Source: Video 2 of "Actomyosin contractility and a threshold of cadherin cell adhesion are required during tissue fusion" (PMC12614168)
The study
The authors culture and live-image the dissected midface of mouse embryos, and use inhibitors and mouse mutants, to ask what roles actomyosin contractility, cell death and cell-cell adhesion play when the medial nasal process (MNP) and lateral nasal process (LNP) join to form the upper lip.

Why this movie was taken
It is part of the basic description of wild-type, untreated tissue, one of several stages filmed. The embryo is at 10 tail somites (10ts, about E10.5). The explant is embedded in agarose with SiR-Actin, a live probe for F-actin (the only signal, shown in pale blue-white). Single panel: a 3D rendering of spinning disk confocal stacks centred on the region where MNP and LNP meet; the two processes are not labelled in the frames. Stacks were taken every 10 or 20 min; the printed clock (h:mm:ss) runs from 0:00:00 to 17:59:59. Scale bar 50 µm. Probe signal rises with time in culture and display thresholds were adjusted during the movie, so overall brightness is not a direct measure of F-actin.

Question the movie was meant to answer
Where is F-actin found around the meeting point of the two nasal processes at this stage, how is it organised, and how do its pattern and the tissue shape change over time?

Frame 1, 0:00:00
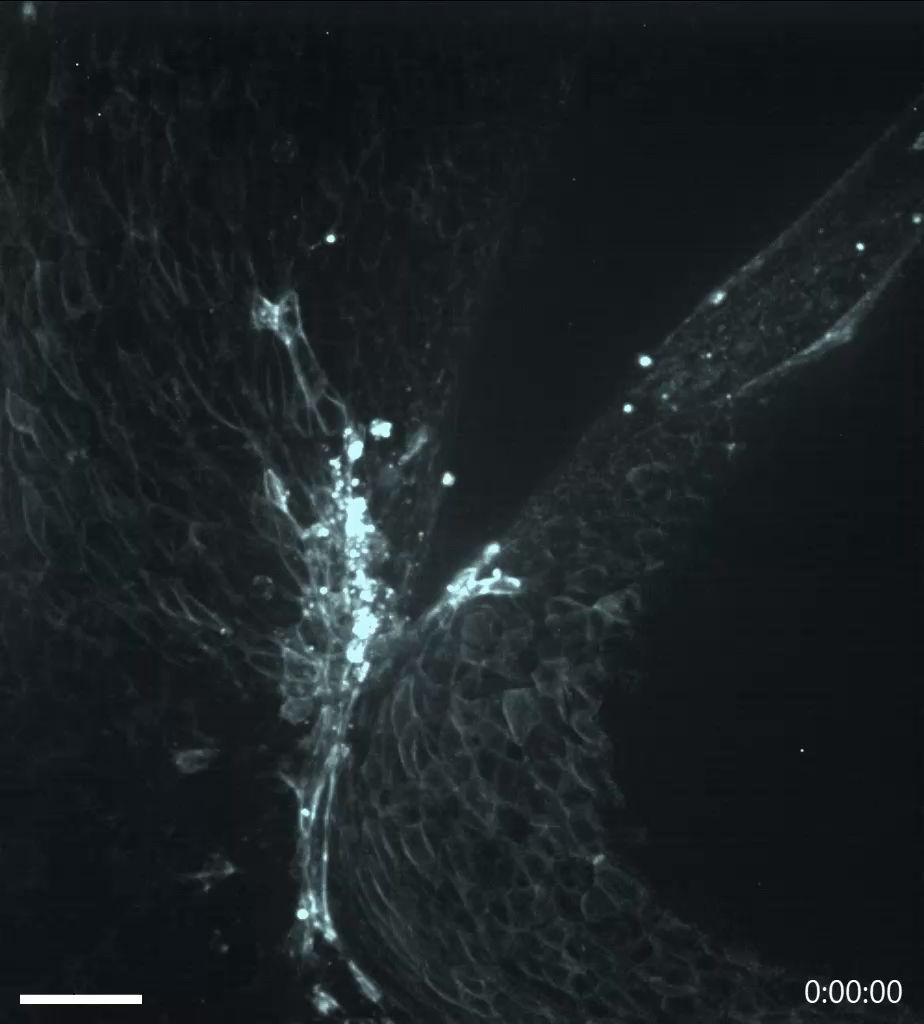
Two outgrowths of the embryonic face, the medial and lateral nasal processes, are meeting around the nasal pit. Each is a mesenchymal core wrapped in epithelium. In normal lip formation the mesenchyme grows, the facing epithelia touch and adhere into a seam, and that seam is later removed so the mesenchyme becomes continuous; failure leaves a cleft lip. SiR-Actin reports the F-actin that outlines cell cortices and, with myosin, can generate tension. The movie asks where this actin concentrates and how it changes as the tissue reshapes, without showing myosin or force directly.

The processes already meet along part of their length, while a V-shaped gap between them remains open above. F-actin is strongest around the meeting point. In line with the junction, a column of bright round bodies, roughly 110 µm long, runs up the broader process some 35 µm back from the gap's margin. They are probably rounded, blebbing or extruded cells and their fragments; some may be dying, but no death marker is present. Opposite it, a short, forked actin-rich structure lies on the rounded process's free margin, just beyond the gap's tip. Along the closed part, actin forms long parallel strands, perhaps aligned cortices or supracellular cables. Cells bordering the junction are stretched, some pointing toward it, whereas the rounded process has polygonal surface cells farther away. This suggests local, anisotropic mechanical stress, though tissue curvature could also contribute. One frame cannot show whether the junction is advancing.

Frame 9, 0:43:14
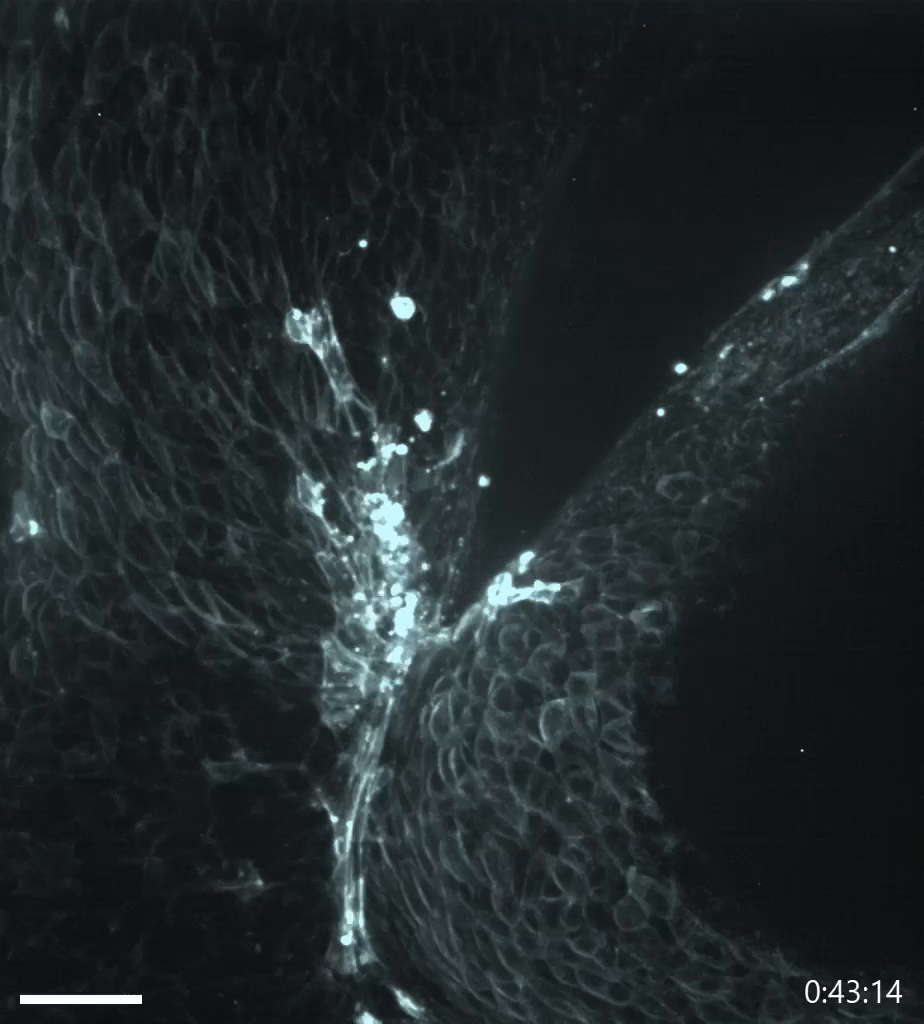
The seam stays put while the cells and fragments along it rearrange. Both processes shift together by about 15 µm, so this is drift of the explant rather than convergence. The tip of the V-shaped gap keeps its place relative to the tissue, with no clear zippering yet.

The column of round bodies is not static: its near-continuous chain breaks into clumps and its upper bodies scatter. This suggests loose, rounded or fragmenting cells being displaced, perhaps during extrusion or death. A new round body, ring-like at first, appears abruptly at about 0:21 on the process beside the column and then persists. It could be a cell rounding up or shed debris that settled there.

Below, the parallel actin strands persist as the bodies move, which fits a stable structure in attached cells. Surface outlines are clearer, probably partly from probe uptake and display changes. They show that cells of the broader process are elongated, many toward the seam, well beyond its border, consistent with longer-range tissue stress but not proof of it.

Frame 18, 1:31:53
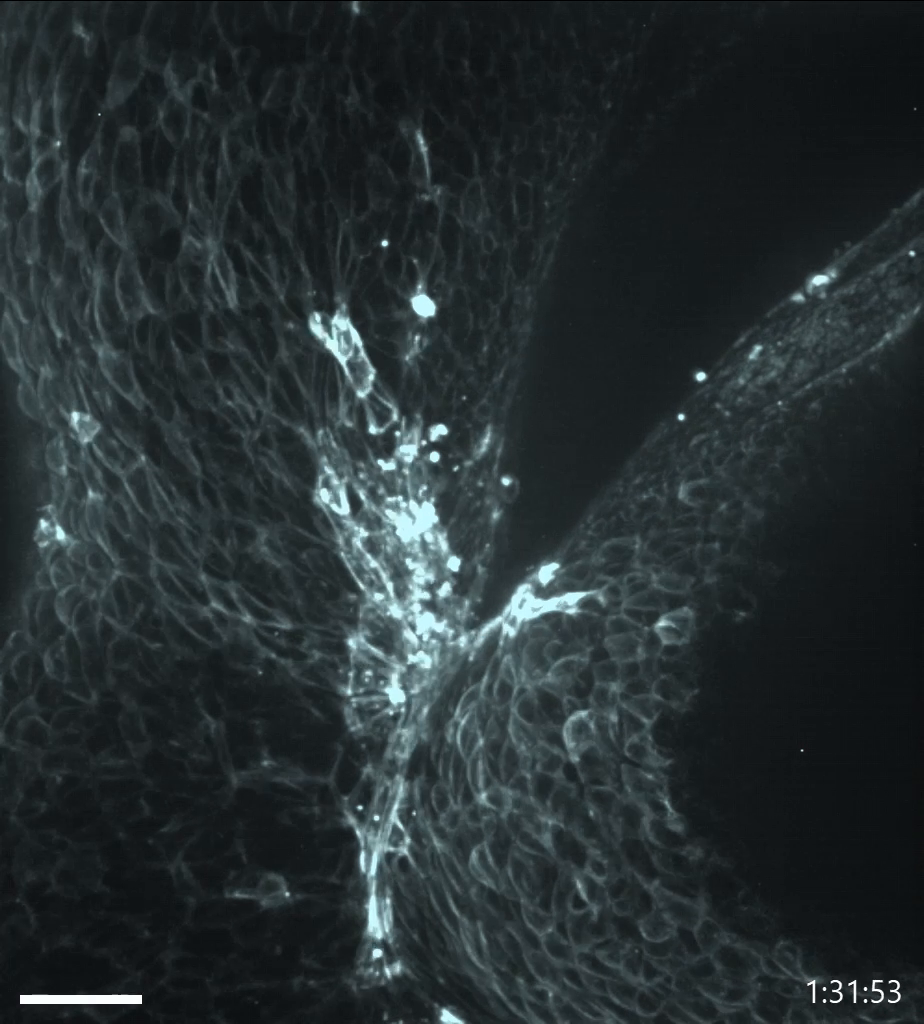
The seam still barely zips forward; the cells around it hold their attachments while the loose material among them keeps rearranging. Gap tip, seam and both processes again move together by roughly 10 µm, so this is mostly drift. Within it, the rounded process slips about 4-5 µm along the seam, away from the gap, relative to the broader one.

The lower part of the round-body column loosens into smaller, scattered bodies, whereas one upper clump persists. As it loosens, a mesh of elongated, actin-rich cells shows beside it, so the bodies probably lie on or among attached cells. At the head of the parallel strands, a bright body appears at about 1:05 and persists where a fan of stretched cells converges. This resembles neighbours drawing in around an extruding cell, but debris lodging there is also possible.

The forked actin-rich structure keeps its shape on the rounded process's free margin, its base at the gap corner, which suggests attached margin cells with a reinforced cortex. Farther up the broader process, a slender actin-rich streak brightens after about 1:15, perhaps a stretched cell strengthening its cortex; its isolated appearance makes probe uptake alone less likely.

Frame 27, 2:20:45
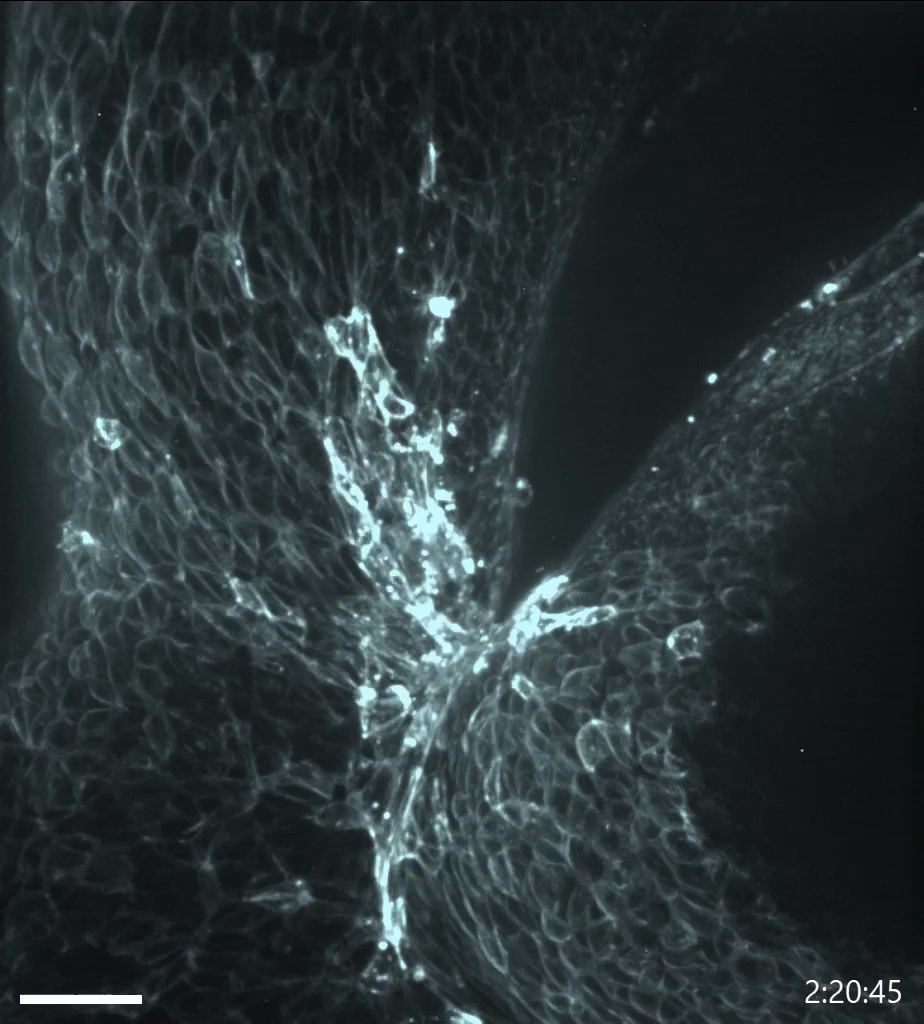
The gap begins to close from its corner, and the cells beside the seam build a more continuous actin-rich border. The broader process's free margin swings over the base of the forked actin-rich structure, so the gap tip climbs about 10 µm along the rounded process's margin. That looks like zippering, although one margin overlapping the other in this projection could look the same.

Along the broader process's side of the round-body column, separate cell outlines and bright spots become a nearly unbroken line about 80 µm long by 2:20. This could be neighbouring cortices aligning and strengthening under tension, or bodies lining up along a cell border.

At the head of the strands, the lodged body gives way by about 1:59 to two bright structures, one crescent-shaped like a cell with a polarised cortex. The converging fan is less distinct, so the extrusion reading remains unresolved.

Isolated elongated cells in the broader process also become actin-rich, one group near the seam at about 1:59 and another farther up soon after. Such local changes suggest individual cells contracting, stretching or becoming stressed.

The two processes are not yet converging as whole tissues: the rounded one slips another 4-5 µm along the seam, so cells beside the column end up about 5-8 µm farther from it, and only the outer flank keeps pace.

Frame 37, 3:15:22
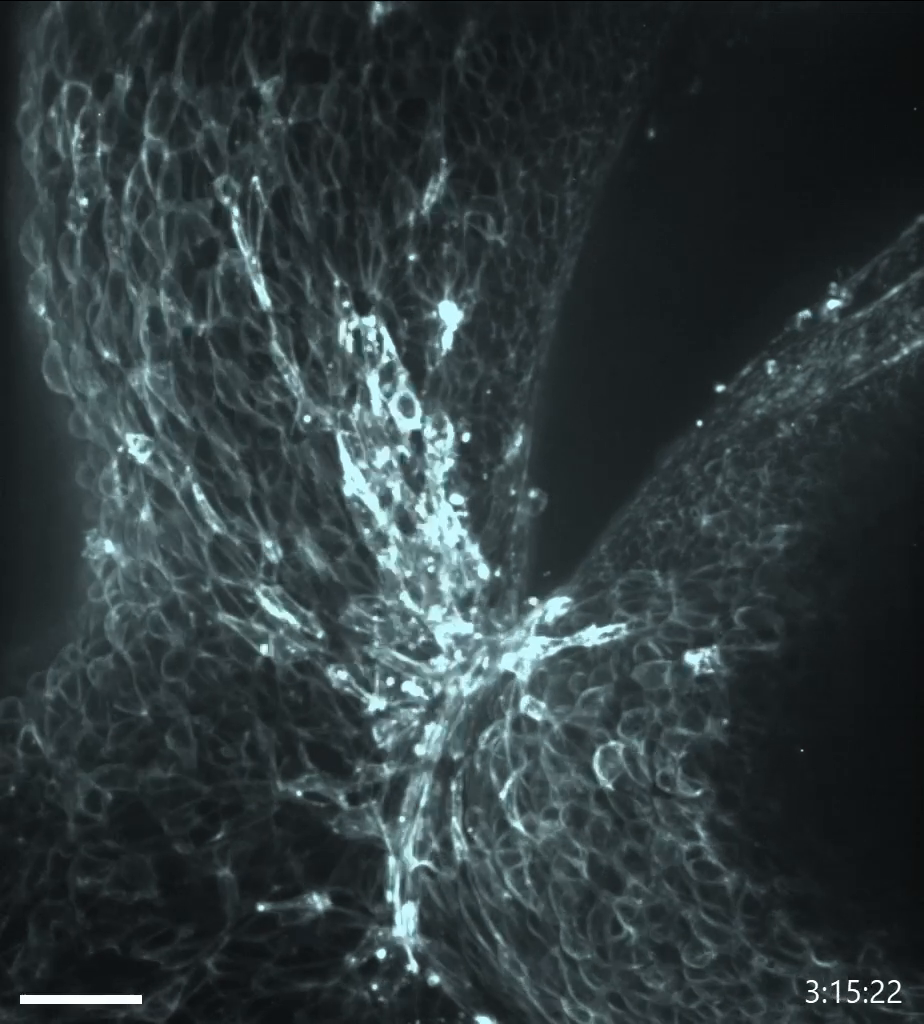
Cells of the broader process are now linking into actin-rich files that run toward the seam. The actin-rich cells seen far up the process shortly before extend, mostly after about 2:48, into a chain roughly 100 µm long by 3:15, too long for one cell. A second chain, closer to the outer flank, appears over the same period. The tissue beneath the first chain shortens by about 6 µm meanwhile, so the neighbours are probably contracting or being compressed together rather than simply stretched, although contact with the probe or stress spreading between cells could also contribute.

The gap corner keeps closing: its tip climbs a further 11 µm or so along the rounded process's margin, and the broader process's margin now reaches the fork's upper prong. Closure is local to the corner. The outer flank moves about 5 µm farther toward the seam than tissue beside the gap, which compacts the broader process, but the rounded process slips away along the seam by as much, so cells beside the column lie about 6-8 µm farther from it.

Along the seam, the actin-rich border noted earlier stays continuous above but looks beaded below, so part of it was probably aligned bodies. An angular cell in the column rounds up, and the crescent-shaped structure at the head of the strands gives way to small bodies, consistent with cells detaching or fragmenting. The parallel strands persist.

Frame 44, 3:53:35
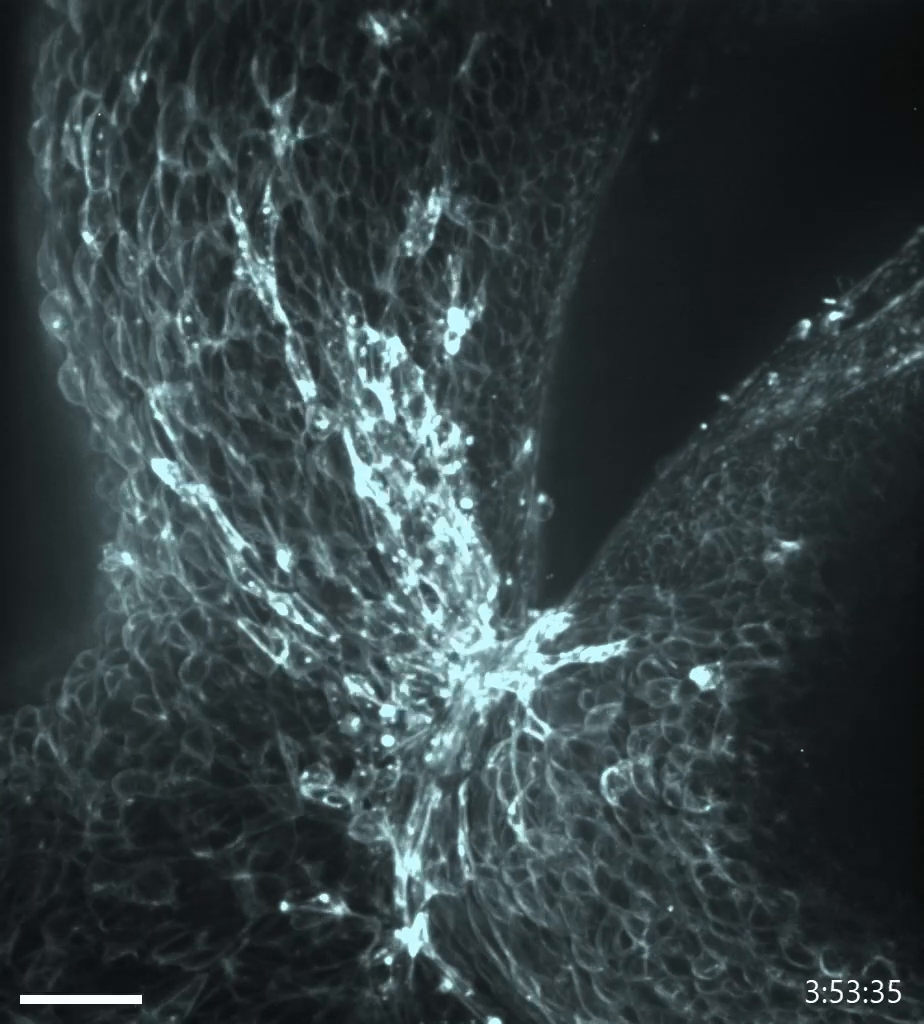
The outer flank of the broader process is drawn toward the seam, and the actin-rich files running through it now extend and break up at the same time. The flank moves roughly 6-8 µm farther toward the junction than tissue beside the gap. This is mainly compaction within the broader process: the flank comes only about 2 µm nearer the rounded process, while cells beside the column still lose 2-4 µm to it. At the gap corner, the broader process's margin settles against the fork's upper prong and the tip creeps a few micrometres farther.

The outer chain becomes a more continuous, brighter file about 85 µm long, pointing at the seam. The tissue under both files shortens by some 3-5 µm, which fits cells contracting or being pressed together along the file better than passive stretching. The inner chain and a patch higher up the process instead become studded with small bright bodies. Their cells are probably blebbing or fragmenting, so tension alone does not explain these files; stress or death may contribute.

In the column, the rounded ring-shaped cell gradually loses its outline among its neighbours, by extrusion, collapse or being covered. The parallel strands become less continuous just below their head, so that part is less stable than earlier notes suggested.

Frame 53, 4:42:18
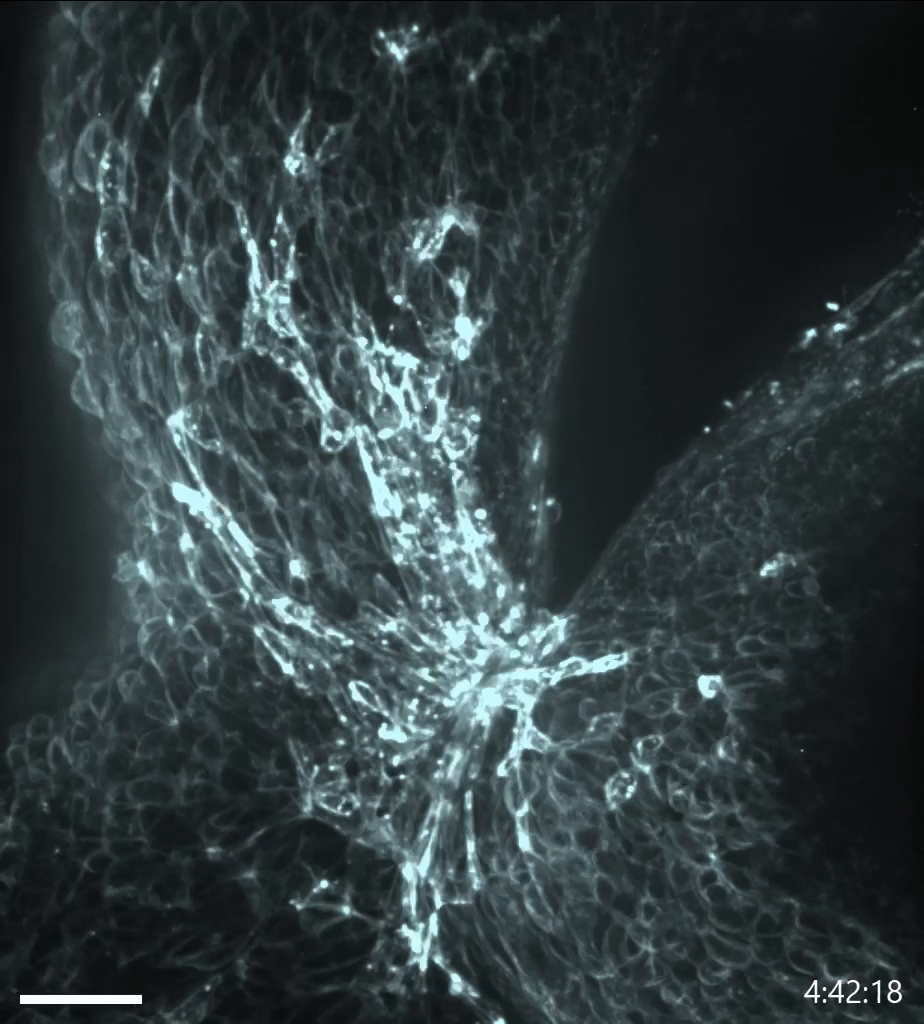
The two processes now start to approach each other as whole tissues, and the actin-rich files join up with structures at the seam. Cells of the broader process, including those beside the column, come about 4-8 µm closer to cells of the rounded process, whose slide along the seam is slowing. Convergence is likely, though rotation is still possible; the gap tip, lodged against the fork, advances little.

The small cell at the lower end of the inner chain becomes angular, its border clear by about 4:20, and bridges the chain to the column's edge. This fits a cell pulled between neighbours, suggesting the files could transmit tension to the seam. The chain keeps its bright bodies, so stress or fragmentation may accompany that load.

From about 4:20 the column's dense upper part opens into outlined, actin-rich cells while its lower part breaks into separate bodies, supporting loose fragments lying over attached cells. The parallel strands below their head are again distinct and straight, so their earlier gap was temporary or hidden. On the rounded process, a crescent-shaped cell becomes a spotted ring, perhaps rounding up or blebbing.

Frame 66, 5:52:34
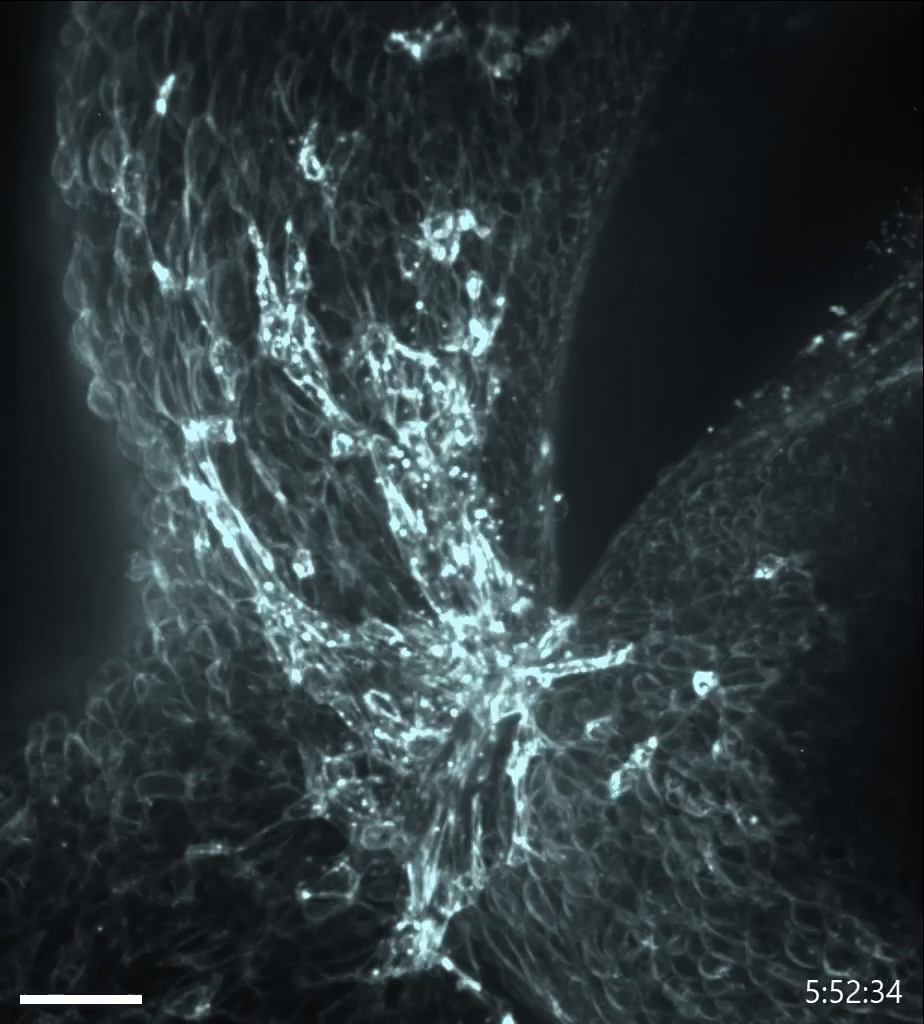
Cells in the actin-rich files and column are now breaking up while the two processes keep closing on each other. Beside the gap, cells that had clear outlines until about 5:04 become packed with small round bodies by 5:31, and the column's nearly continuous border splits into shorter pieces. Many bodies therefore seem to form in place from attached cells, so the earlier view of fragments merely lying over them is incomplete. Blebbing during cell death is likely, but unproven without a death marker.

The angular cell bridging the inner chain and column shrinks to a compact, bright form yet stays in place, perhaps contracting or collapsing. At the head of the outer file, a squat cell about 20 µm wide brightens by 5:14, lying across the file, which simple end-to-end stretching does not explain. The file itself persists as several parallel strands.

Cells of the broader process move about 5 µm toward the seam and rounded-process cells about 2 µm the opposite way, so the two come 5-9 µm nearer. That argues against simple drift, though tilting remains possible. The gap tip gains another 5-6 µm along the rounded process's margin and now sits at the far end of the fork's upper prong, which has passed from the open margin into the closed seam.

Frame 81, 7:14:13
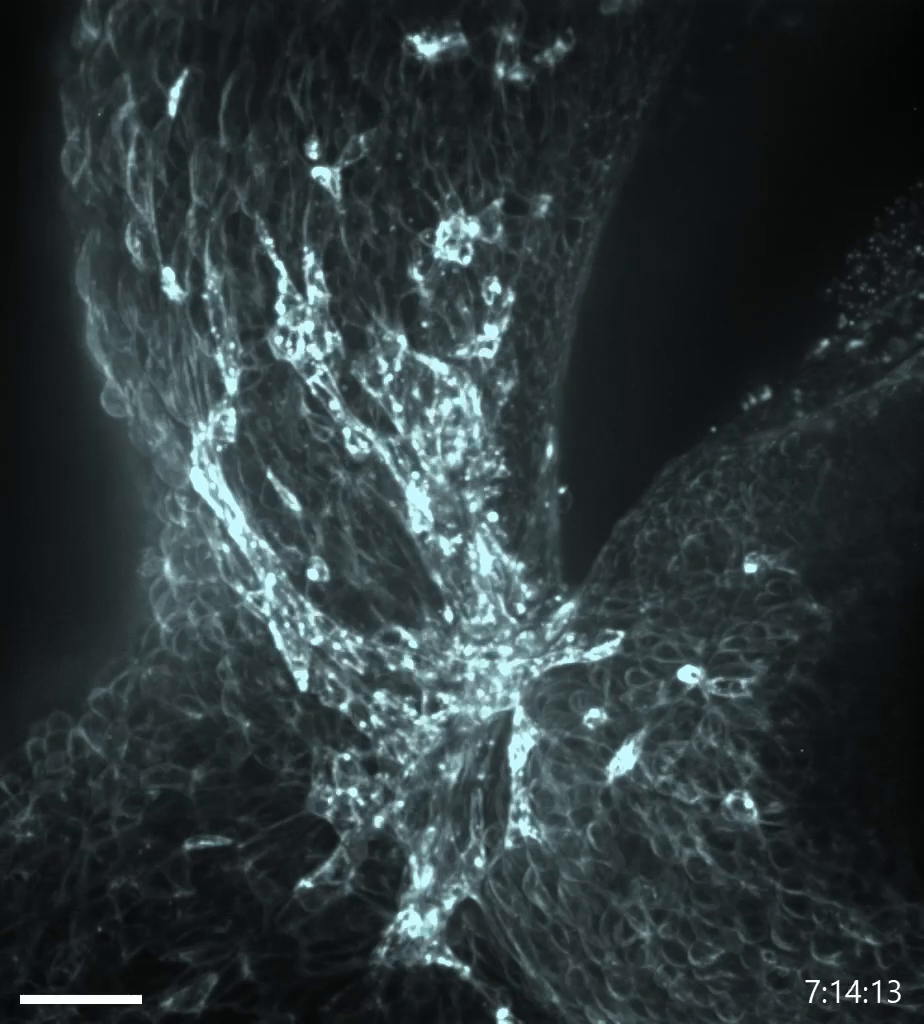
The two processes are still closing on each other, with cells on both sides now moving measurably inward. Cells of the broader process shift about 4-5 µm toward the junction and those of the rounded process about 5-7 µm the opposite way. This makes drift even less likely as the main cause, although tilting could contribute. The gap tip climbs a further 6-9 µm along the rounded process's margin and about 5 µm along the broader one, so the corner closes together with the tissue around it.

The outer file gains continuity toward its far end. The squat cell that lay across it narrows from about 6:30 and turns into line with it, joining a spotted chain beyond. This fits a cell drawn into a tension-bearing file, or simply one changing shape as it becomes stressed.

In the inner chain, the bridging cell rounds into a spotted ring by about 6:46, so its collapse was incomplete; it is more likely rounding or blebbing in place. An angular cell on the far side of the seam shrinks to a short spike over a similar period.

The strands at the seam become finer and more closely packed, with a narrow dark slit between them and a bright edge facing the rounded process, perhaps through sideways compression.

